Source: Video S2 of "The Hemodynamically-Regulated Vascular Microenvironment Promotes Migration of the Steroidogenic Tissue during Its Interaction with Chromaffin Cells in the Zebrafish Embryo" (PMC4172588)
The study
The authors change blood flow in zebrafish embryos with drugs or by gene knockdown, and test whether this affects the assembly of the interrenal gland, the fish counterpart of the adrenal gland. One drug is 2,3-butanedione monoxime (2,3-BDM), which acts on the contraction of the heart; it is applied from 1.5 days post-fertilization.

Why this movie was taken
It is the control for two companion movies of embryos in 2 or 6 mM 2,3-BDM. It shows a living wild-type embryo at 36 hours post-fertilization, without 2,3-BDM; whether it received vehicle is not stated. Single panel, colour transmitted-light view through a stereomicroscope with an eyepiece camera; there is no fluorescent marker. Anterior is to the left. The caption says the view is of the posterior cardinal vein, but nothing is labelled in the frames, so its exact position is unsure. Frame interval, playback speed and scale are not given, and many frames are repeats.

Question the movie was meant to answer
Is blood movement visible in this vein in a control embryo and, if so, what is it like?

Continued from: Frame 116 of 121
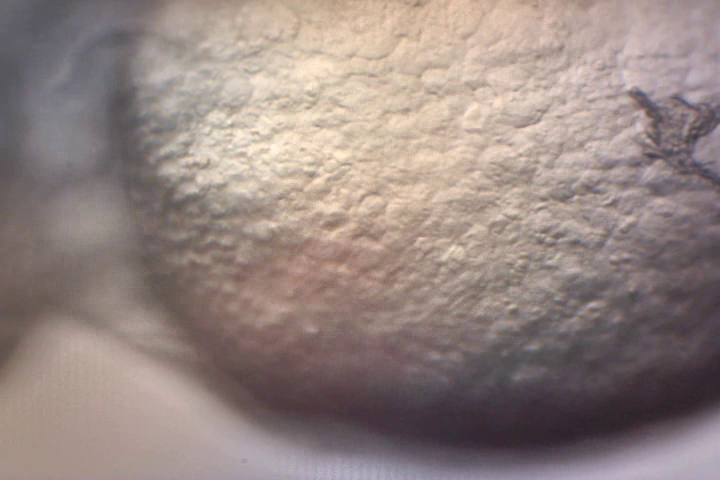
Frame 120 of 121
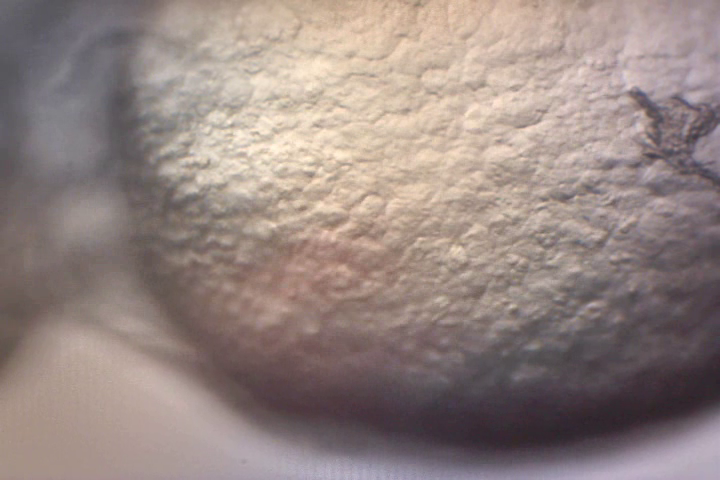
The heart probably swings back toward its other phase at the very end. The pale tissue just ahead of the yolk stays faint and spread through most of the interval, then in one step becomes a smaller, brighter patch with the darker band beneath it restored, while the yolk edge and melanophore hold still.

The blood layer changes in that same step, although the views are far apart and the best moving match for the mid-yolk grain, a long shift down and forward, is weak. The haemoglobin-like tint strengthens slightly at its upper end and the smooth area inside it turns grainy, while the wrinkles near the yolk's front edge and the bright spot lower down keep their places.

Over the whole movie, blood flows in one consistent direction, down over the yolk and forward toward the heart, in a broad sheet beneath a fixed surface, while the heart probably beats. The path fits the common cardinal vein, which drains the posterior one. Speed in real units cannot be given without a scale and frame interval.

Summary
In this 36-hour zebrafish embryo, blood flows over the yolk toward the heart. Beneath a stationary surface of bumps and creases, a finer grain, probably red cells in a thin layer, shifts together down the yolk and forward. The moving sheet covers much of the upper and middle yolk, about a third of the view. Its movement is clear at frames 24–28, 54–66, 74–78 and, most evenly, 104–112. Each short step is about a twentieth of the sheet's width; other steps are about twice as long, probably because the views are unequally spaced in time. The grain moves fastest along the middle of the sheet and more slowly toward its margins.

The heart is probably beating just ahead of the yolk, where blurred tissue alternates between compact and spread forms, for example at frames 36–40, 56–70 and 102–112. The yolk edge and melanophore stay in place. A haemoglobin-like tint persists at the lower front border of the moving sheet and does not follow the heart's phase. Heart rate and true flow speed cannot be given without a frame interval and scale.

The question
Yes: blood movement is visible in this control embryo. It runs in one direction, from the trunk side of the yolk down and forward toward the heart's inflow, and no reversal is seen in any step that can be matched (for example 24–28, 56–66 and 104–112). Steps of equal length from frame 104 to 112 span opposite changes of the heart tissue, so flow looks continuous across the beat, although weak pulsing cannot be excluded. Single cells cannot be followed reliably; the evidence is the shared shift of the grain. The path over the yolk fits the common cardinal vein, which carries blood from the posterior cardinal vein to the heart, better than the posterior vein itself.

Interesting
1. Flow is fastest in the middle of the sheet and slower near its margins, as expected in one wide channel with drag at its sides. In other work, circulating red cells supply VegfC to the common cardinal vein and so promote its ensheathing of the lumen (PMC4967926). Whether the wall is complete here is unknown; imaging endothelial and red-cell reporters together would show it.

2. The tint lies where the stream approaches the lower front of the yolk and slows. Blood may be deeper, or seen more edge-on, there. This is a guess; optical sections of labelled red cells would measure depth.

3. The companion embryos differ as the drug would predict. At 2 mM 2,3-BDM the grain only creeps down the yolk, and at 6 mM it flickers without any steady shift, while this control streams. Each is one embryo, and the frame intervals are not stated, so several embryos filmed at a known rate are needed to turn this into a dose response.

